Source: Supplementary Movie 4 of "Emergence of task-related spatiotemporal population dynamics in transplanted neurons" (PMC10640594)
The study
The authors make a stroke in the primary motor cortex of adult male wild-type mice, remove the dead tissue, and fill the cavity with dissociated E18 mouse cortical cells in Matrigel. The donor neurons express the calcium indicator GCaMP6f; donor glia and vascular endothelial cells are unlabelled. An implanted prism lens and head-mounted one-photon miniscope image the graft over months.

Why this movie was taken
It is part of the blood flow imaging, done around 14 weeks after implantation. Fluorescein (FITC)-dextran, which labels blood plasma, was injected intraperitoneally 1 h before imaging. Left: FITC-dextran alone, in grey. Right: the same signal in red, with transplanted neurons in green; the cells come from calcium imaging co-registered with the dextran video. The vertical scale marks cortical depth (about 800 µm, 200 µm divisions). About 10 s, acquired at 60 Hz, played at real speed.

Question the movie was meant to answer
Is there blood flow within the graft, and where is any dextran signal relative to the transplanted neurons?

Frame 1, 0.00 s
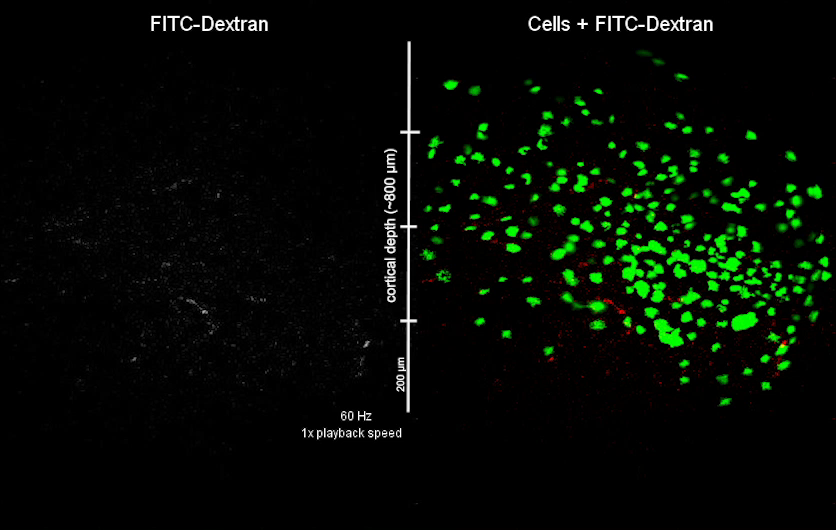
The graft is a piece of rebuilt motor cortex: E18 neurons, with unlabelled donor glia and endothelial cells, fill a stroke cavity and have survived about 14 weeks. Tissue this thick cannot live on diffusion alone. In normal cortex, neurons lie within a few tens of micrometres of a capillary, which delivers oxygen and glucose and clears heat and waste. A graft therefore needs vessels, grown in from the host, built by donor endothelium, or both, and joined to the host circulation. FITC-dextran tests that connection: it travels in plasma, while red cells exclude it and pass as dark gaps, so moving contrast along a fixed path would indicate flow.

At this moment neurons occupy most of the imaged depth, packed most densely in the deeper half. Their map comes from separate calcium imaging, so it reports position, not current firing. Dextran appears as sparse, short streaks between the somata, the clearest a curved segment roughly 100 µm long bordering the dense deep cluster, with another among neurons near the deep edge. These are probably stretches of small vessels carrying plasma. The patchiness could reflect gaps between red cells, vessels leaving focus, or background subtraction; a single frame cannot show flow or exclude leaked tracer.

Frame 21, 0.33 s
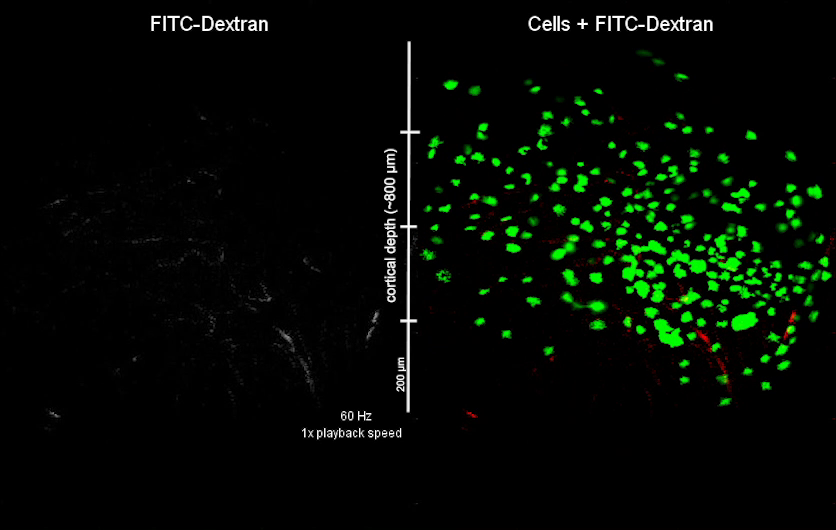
Plasma is probably flowing through the deep graft, because individual stretches of vessel gain, lose and shift dextran signal within a fraction of a second. The curved segment beside the dense deep cluster faded. Below the cluster, a short streak brightened, moved some 50 µm toward the surface at about 0.3 mm/s, and dimmed over about 0.2 s. By now a different, oblique path roughly 140 µm long has lit from the cluster's deep border past sparser neurons, almost all at once, so it gives no direction. Leaked tracer would give a diffuse, slowly changing haze, so it explains this poorly. More likely, dextran-bearing plasma alternates with red cells that exclude it.

The segment among neurons at the lateral deep edge persists and shifts steadily toward the surface, by about 70 µm, or roughly 0.2 mm/s. That is probably plasma transport; slight tissue motion could contribute, and the fixed neuron map cannot reveal it, but segments changing at different times argue against motion alone. Fainter linear paths also appear at mid-depth, suggesting a wider network whose flow direction is not yet clear.

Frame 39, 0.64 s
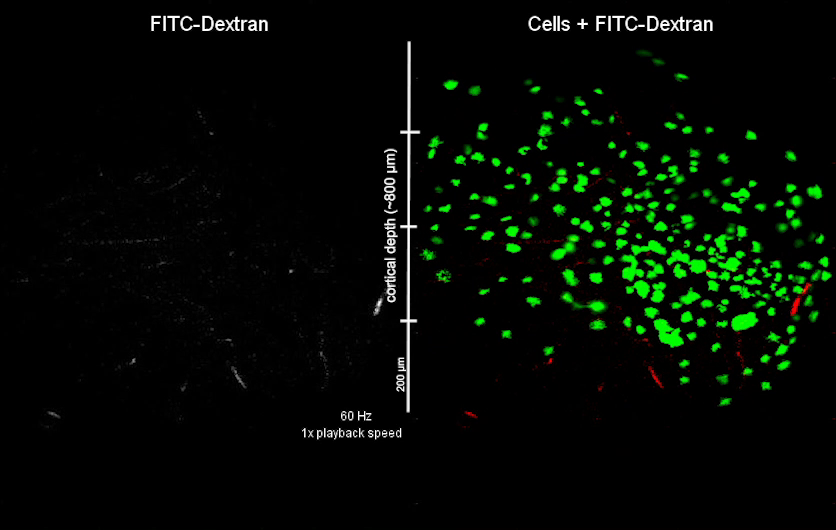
Plasma supply to the deep graft shifts among vessels from moment to moment. The curved path below the dense cluster lost most of its dextran signal between about 0.43 and 0.48 s. Over the next 0.15 s, a neighbouring segment about 60 µm long brightened in place, and a beaded path appeared below the large soma nearby. This staggered filling fits uneven red-cell traffic, with plasma-rich stretches lighting each vessel in turn.

The vessel among neurons at the lateral edge dimmed, then brightened, and its signal moved about 30 µm toward the surface from 0.48 to 0.64 s. Because the neighbouring segment stayed put, whole-field motion is now a weaker explanation than flow. The shift implies roughly 0.2 mm/s, plausible for a capillary, but a repeating pattern of red cells could mislead this estimate.

A beaded path at mid-depth persists, and another is now clear in the superficial graft, so probable perfusion is not confined to the deep cluster.

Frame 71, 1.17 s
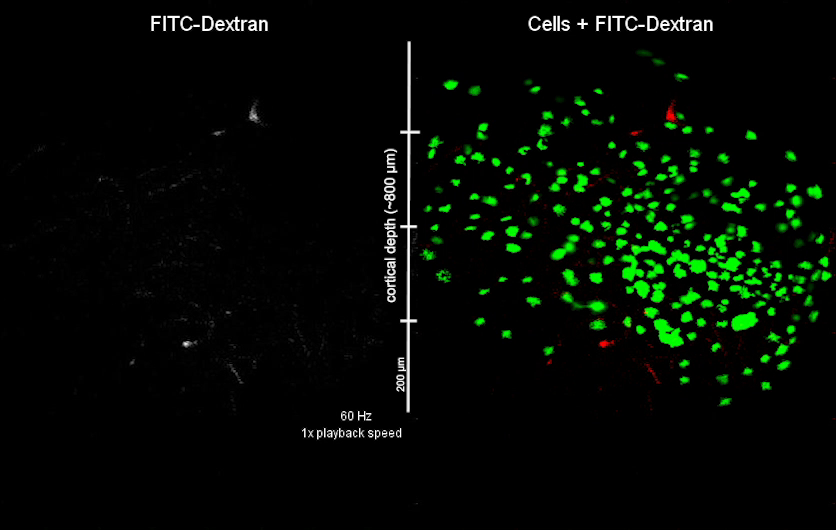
Plasma is now seen advancing along two graft vessels in opposite directions, the firmest evidence so far that the graft is perfused. In the lateral vessel, the dextran-rich stretch kept moving toward the surface, shortened as it passed a neuron, and vanished by 0.99 s. It covered about 60 µm in 0.26 s, supporting the earlier estimate of roughly 0.2 mm/s. From 0.90 to 1.17 s, a short dextran streak travelled some 50 µm deeper along the superficial beaded path, at a similar pace. Tissue motion shifting the whole field could not produce both.

Below the dense cluster, dextran collected at the surface-facing end of a short vessel by 0.85 s, then faded. Between about 0.88 and 1.02 s a separate, shallower curved path lit faintly along the cluster's deep border, together with a vessel that meets it midway and rises past a neuron, probably a branch. By 1.17 s a compact spot marks one end of that curved path, perhaps another plasma gap between red cells. The superficial patch that brightened over the last 0.2 s may be a vessel bend or branch point; it does not yet show flow by itself.

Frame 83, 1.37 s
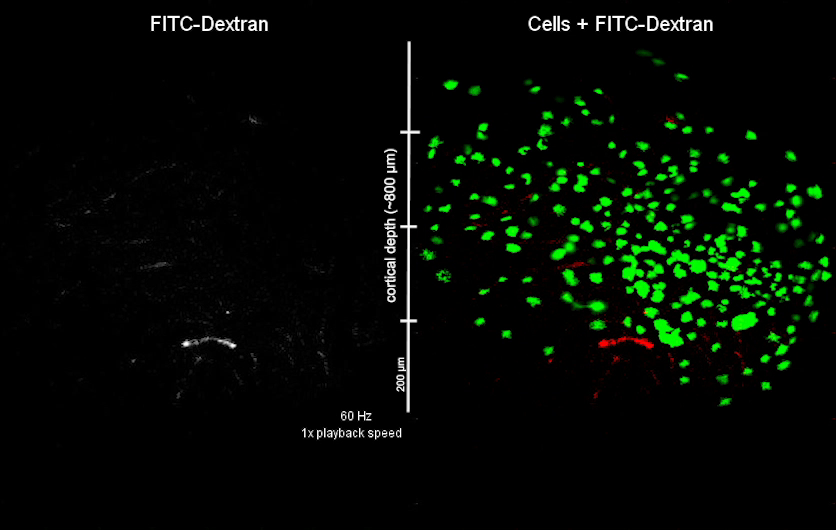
Plasma refills the curved vessel along the deep border of the dense neuron cluster, and it does so in one direction. From about 1.17 s the signal extended from the compact dextran spot toward the cluster, while its starting end stayed bright, so the spot marks the inflow end. The far end brightened by about 1.35 s, leaving a continuous arc about 120 µm long. The front moved at roughly 0.6 mm/s, about three times faster than in the lateral and superficial vessels tracked earlier, but close to the mean of about 0.7 mm/s reported for red cells in capillaries of awake mouse cortex (PMC6636997). The vessel rising from the arc's middle brightened little, so most of this column stayed in the arc.

The superficial patch faded by 1.34 s, its remnant lying slightly deeper beside a neuron. Such rapid clearance fits a vessel bend better than leaked tracer. Short segments beside the cluster at mid-depth brightened meanwhile, again out of step with the other vessels.

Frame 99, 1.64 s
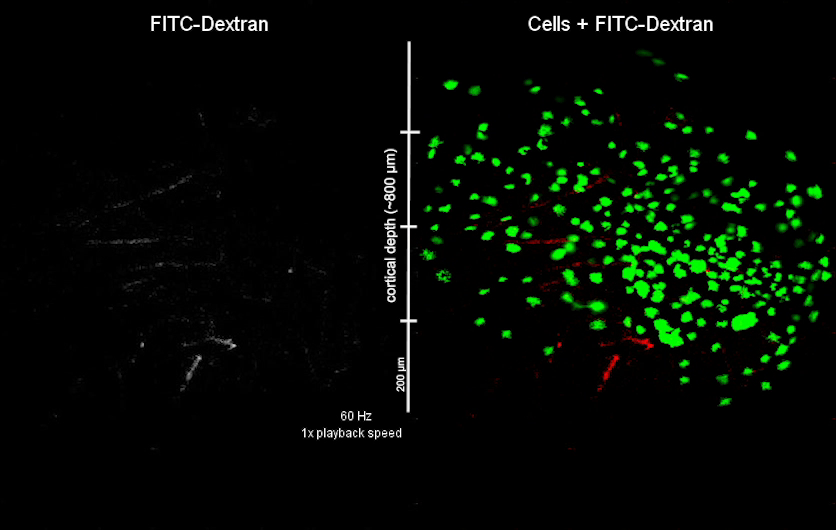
The curved vessel now passes its plasma on toward the neuron cluster. It stayed bright until about 1.52 s, then dimmed from its inflow end, and by 1.64 s its strongest signal was the stretch nearest the neurons. Clearing thus runs in the same direction as filling, which supports the flow direction inferred earlier. The trailing edge receded at about 0.6 mm/s, matching the filling front, as expected when one column of plasma passes through at a steady speed.

A vessel running deeper from just below the arc brightened from 1.56 s, first at its arc-facing end and near its middle, and its bright stretch grew to about 80 µm by extending away from the arc. It may be a branch, but no junction is visible, and part of it was already faintly lit.

At mid-depth, several roughly parallel vessels gained dextran signal between the neurons. In one, the brightest stretch moved away from the dense cluster after 1.51 s, probably plasma transit, though uneven brightening could mimic it.

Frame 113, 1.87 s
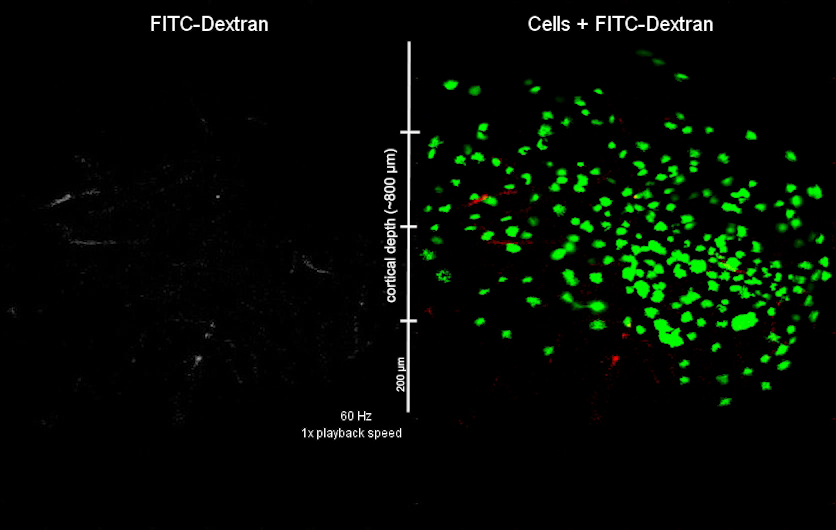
The graft's mid-depth vessels now carry plasma away from the dense neuron cluster. In the one lying between sparser neurons, the dextran-rich stretch moved that way while the path behind it darkened. The pace, roughly 0.7-0.8 mm/s, is near the capillary average in healthy mouse cortex (PMC6636997) and strengthens the earlier suggestion of transit. The deeper parallel vessels faded, while a more superficial vessel near the graft's opposite edge brightened from 1.79 s beside a neuron.

The arc finished clearing by about 1.72 s, its last signal at the end nearest the cluster, which again supports flow toward those neurons. The vessel below it divided its signal: one stretch gathered at the arc-facing end while the other moved deeper by about 1.80 s. Supply may enter near its middle and part both ways, although red cells between two plasma stretches could look similar. Because the arc-facing end stayed bright after the arc emptied, simple feeding from the arc looks unlikely.

Within the dense cluster, dextran ran along a curved vessel from about 1.7 s at roughly 0.4 mm/s, rounding the deep turn of a loop and heading back toward the cluster's centre. Vessels therefore run among its neurons, in projection, as well as around them.

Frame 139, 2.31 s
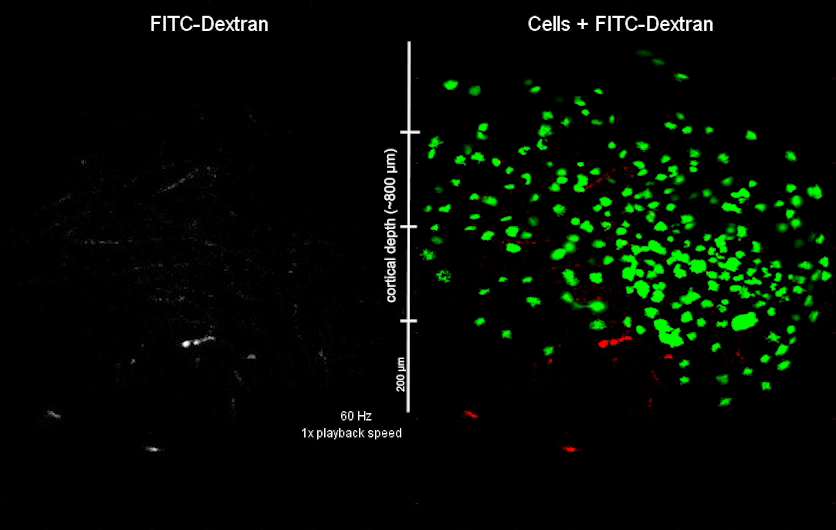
Plasma leaves the arc's surroundings by a vessel that meets the arc midway and climbs away from the dense cluster. A faint dextran spot lay at that meeting point from about 1.77 s, rounded a bordering neuron by 2.02 s, then moved away among sparser neurons until about 2.24 s, covering roughly 100 µm at about 0.3 mm/s. It may be a branch of the arc, taking a small share of its plasma. Yet the bright column itself left by the arc's cluster-facing end, and the rising vessel stayed far dimmer, so two vessels crossing at different depths remain possible.

The arc then began refilling from the same inflow end. Two beads appeared by 2.24 s, and by 2.31 s signal extended some 35-50 µm toward the cluster, at roughly 0.7 mm/s. Just beforehand, the vessel below relit and its signal concentrated at its arc-facing end by 2.09 s, while its lower half again carried plasma deeper. Flow on into the arc is possible from this timing, but no bridge is visible.

A superficial vessel also filled and faded independently. Two spots beyond the deepest mapped neurons brightened and persisted, possibly in host tissue, but show no trackable flow.

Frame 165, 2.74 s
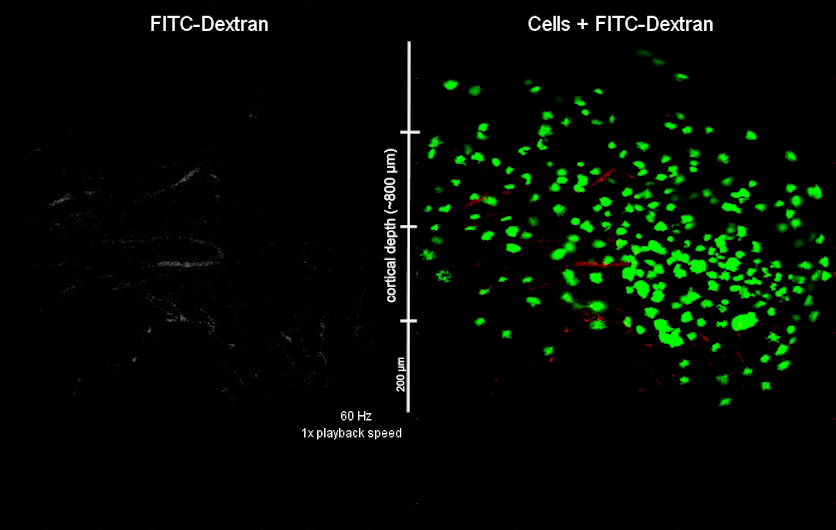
The graft repeats the same delivery sequence, which strengthens the view that the arc carries plasma toward the dense cluster. The arc filled to about 110 µm by 2.37 s, its front advancing at roughly 0.7 mm/s. It then emptied from its inflow end, so by 2.53 s dextran remained only beside the neurons. As this cleared, a faint signal reappeared where the rising vessel meets the arc and around the bordering neuron. It shifted little, so this pass adds only weakly to the case for a branch leading away.

At mid-depth, a stretch of about 120 µm lit from 2.59 s, lengthening toward the cluster, and by 2.74 s appears to join a fainter, more superficial limb through a tight bend at the cluster's edge. This is probably a hairpin capillary loop with inflow along its deeper limb, though overlapping vessels could look alike and the fainter limb's direction is not yet shown.

Both spots beyond the deepest neurons disappeared, one by 2.37 s and the other more gradually, favouring plasma in vessels over leaked tracer.

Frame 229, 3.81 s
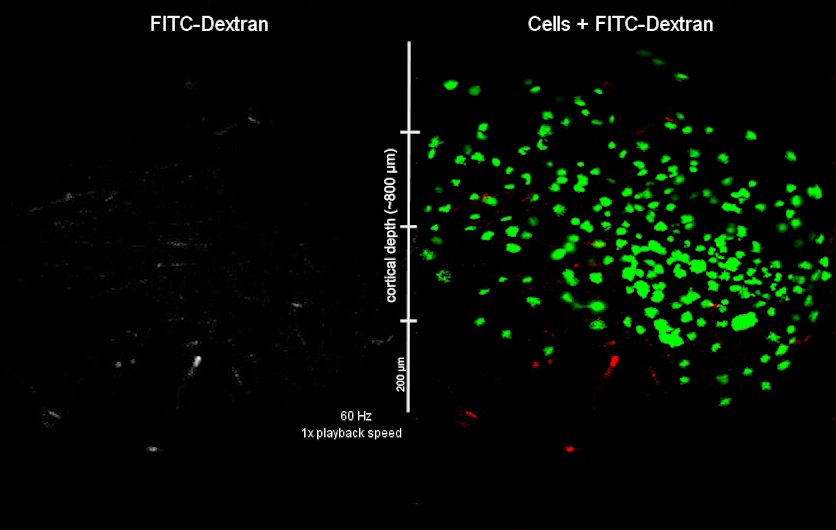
The hairpin at the dense cluster's edge now looks like a real capillary loop, with plasma entering along its deeper limb and leaving along the shallower one. By 2.93 s dextran had cleared from the far part of the deeper limb and lay near the bend beside the neurons. It then appeared in the shallower limb by 3.09 s. The pace in the deeper limb was about 0.8 mm/s. A bright stretch some 130 µm farther from the cluster at 3.46 s arrived too late to be the same plasma at that pace, so it is more likely a following one. The deeper limb relit meanwhile, as continued supply would predict.

Just deeper than the arc, signal grew from the deep end to the arc-facing bend of the neighbouring vessel between 3.63 and 3.81 s, leaving a compact patch with a trailing streak. The streak's brightest part slid deeper as the patch formed, so plasma probably again parts both ways from the vessel's middle. Nearer the cluster, another signal rose toward the surface from about 2.8 to 3.3 s. Two spots beside an isolated deep neuron flickered in place. They could be vessels seen end-on or tracer retained outside flow, so they do not show perfusion.

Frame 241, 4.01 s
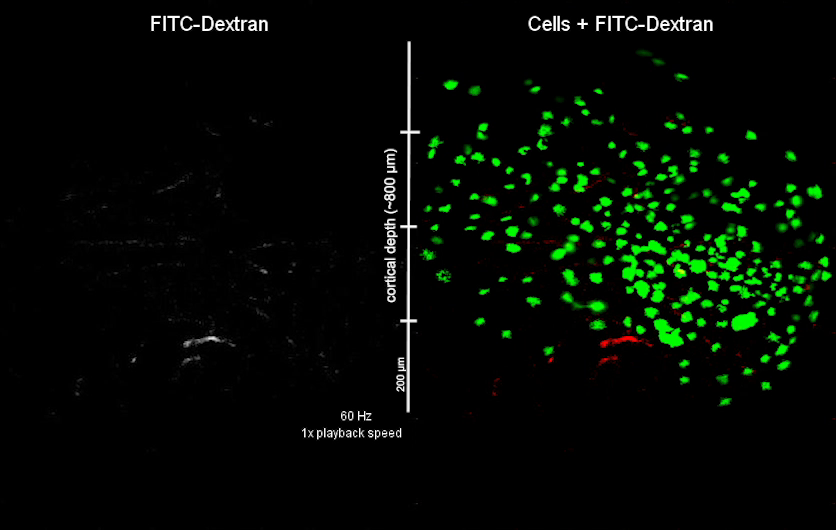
A fresh plasma column enters the arc and runs toward the dense cluster, while the vessel just deeper turns its own plasma away. Two dextran beads appeared at the arc's inflow end from about 3.84 s. They merged by 3.91 s, then the front ran toward the dense cluster, leaving about 110 µm lit by 4.01 s. Its pace, roughly 0.5-0.6 mm/s, and its direction match the earlier fillings.

The patch in the deeper vessel had brightened just before, so a shared upstream supply is possible. However, its signal rounded the arc-facing bend from about 3.90 s and moved off along a second limb at roughly 0.4 mm/s, forming the short curved segment seen now. A tight turn carrying plasma past the arc fits this better than delivery into it, and no bridge between the two vessels is visible.

A long, faint mid-depth path also lit. Within the cluster, dextran overlapped a neuron from about 3.88 s; one-photon imaging superimposes depths, so this probably marks a vessel passing over or under the cell, not uptake.

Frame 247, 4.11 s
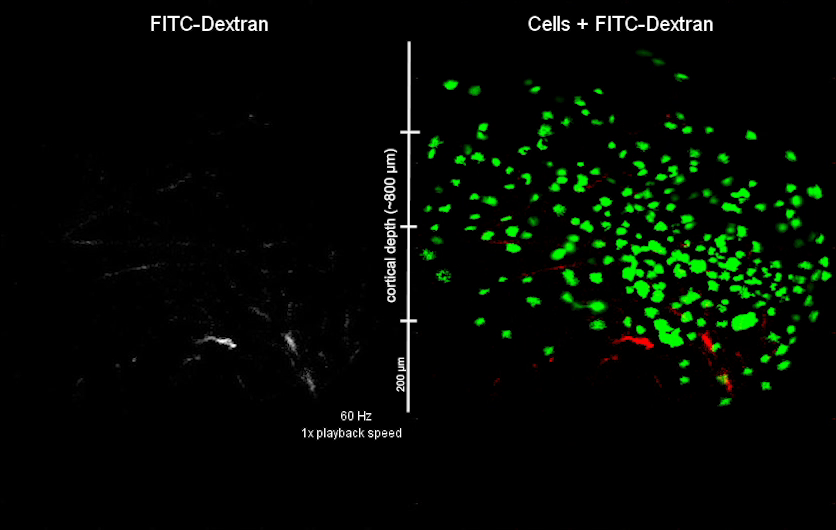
The oblique vessel beside the deep border of the dense cluster fills with plasma again, along the path that lit near 0.33 s. Dextran appeared beside a neuron there at 4.03 s. A second stretch lit near a deeper neuron by 4.05 s, and both strengthened into an interrupted path of about 130 µm. Read as a front, this would mean several mm/s, too fast for a typical capillary. The broad, fuzzy signal could be a larger, faster vessel, and its repeated, whole-length switching fits one. A slight focus shift is also possible, so I would not assign a direction.

The arc again cleared from its inflow end, its trailing edge receding about 50 µm in 0.1 s, near 0.5 mm/s, while the stretch nearest the neurons stayed bright. This repeats the earlier emptying and supports flow toward the cluster. The vessel just deeper dimmed too, its last plasma leaving along the hooked limb away from the arc. At mid-depth, a stretch of roughly 110 µm among sparser neurons brightened after 4.05 s, without clear transit.

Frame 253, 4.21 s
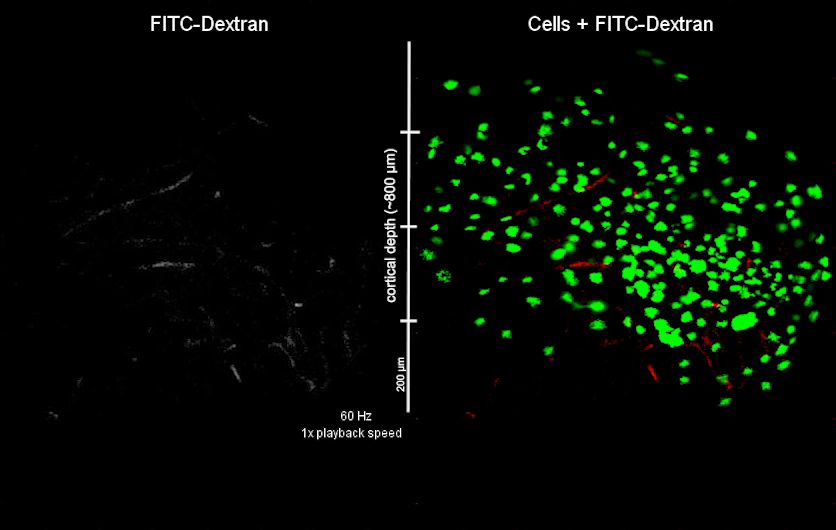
Plasma moves toward the dense cluster along the mid-depth vessel that showed no clear transit earlier. Its dextran-rich stretch shifted roughly 60-70 µm among the sparser neurons, clearing behind as it advanced ahead, or about 0.7 mm/s. This is probably the hairpin's deeper limb, and the direction supports inflow there. The pace is close to that of the previous pass through this limb, as steady supply would predict.

The arc finished emptying toward the neurons, again at about 0.5 mm/s. The oblique vessel faded in place from about 4.18 s, leaving a thin curved path. Its rapid loss argues against leaked tracer but still gives no direction.

More superficially, a path of some 300 µm brightened along most of its length from 4.16 s, too nearly at once to track. Just deeper than the arc, a short stretch nearer the cluster brightened and began to shift toward the surface, as the short streak there did at the start of the movie.

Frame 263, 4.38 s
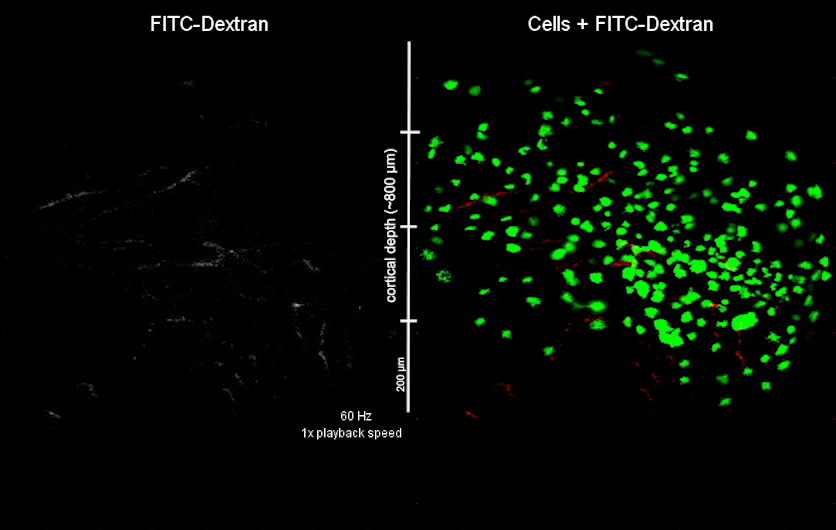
Plasma now reaches the tight bend at the dense cluster's edge, strengthening the case that the hairpin's deeper limb carries inflow. The dextran-rich stretch kept moving toward the neurons, and its trailing edge advanced roughly 120 µm in 0.17 s, about 0.7 mm/s, matching the preceding estimate. From about 4.30 s signal appeared where the vessel meets the bordering neurons, and by 4.38 s it curved toward the surface between them while the deeper limb emptied behind it. The shallower limb is still only faintly lit, so onward passage through the loop is not yet shown here.

The short stretch just deeper than the arc kept moving toward the surface at about 0.3 mm/s and bent toward the arc-facing end of the neighbouring vessel as it dimmed, rather than into the arc. The oblique vessel cleared almost completely. Beneath the large soma a beaded path carried signal toward the surface, at roughly 0.7 mm/s, so several deep vessels send plasma up toward the cluster. In the superficial graft a vessel parallel to the long path gained signal along about 130 µm, too uniformly to give a direction.

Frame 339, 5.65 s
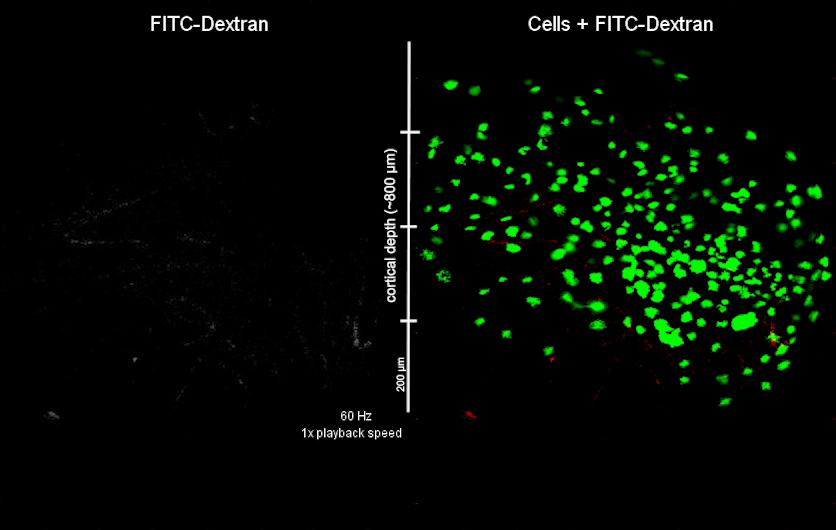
The hairpin now appears to be part of a longer serpentine route through the graft. After plasma reached the bend at the dense cluster's edge, the shallower limb lit by 4.60 s, supporting the onward passage that was unproven at 4.38 s. By 4.80 s dextran had extended farther from the cluster to a second sharp bend among sparse neurons, where a superficial limb turns back. Followed along the vessel, the signal advanced at roughly 1 mm/s, brisk but within the range of cortical capillaries (PMC6636997). The sequence seems to repeat: the deeper limb brightened at 5.23 s and the far bend relit by 5.65 s, a similar delay. Overlapping separate vessels remain possible.

In the lateral vessel, a long dextran-rich stretch moved toward the surface from about 4.9 to 5.4 s, at roughly 0.5 mm/s. The direction matches the earlier transit, but the pace is about twice as fast, so flow in one graft vessel varies within seconds. Beyond the deepest neurons, spots only flickered in place, so they still do not show perfusion.

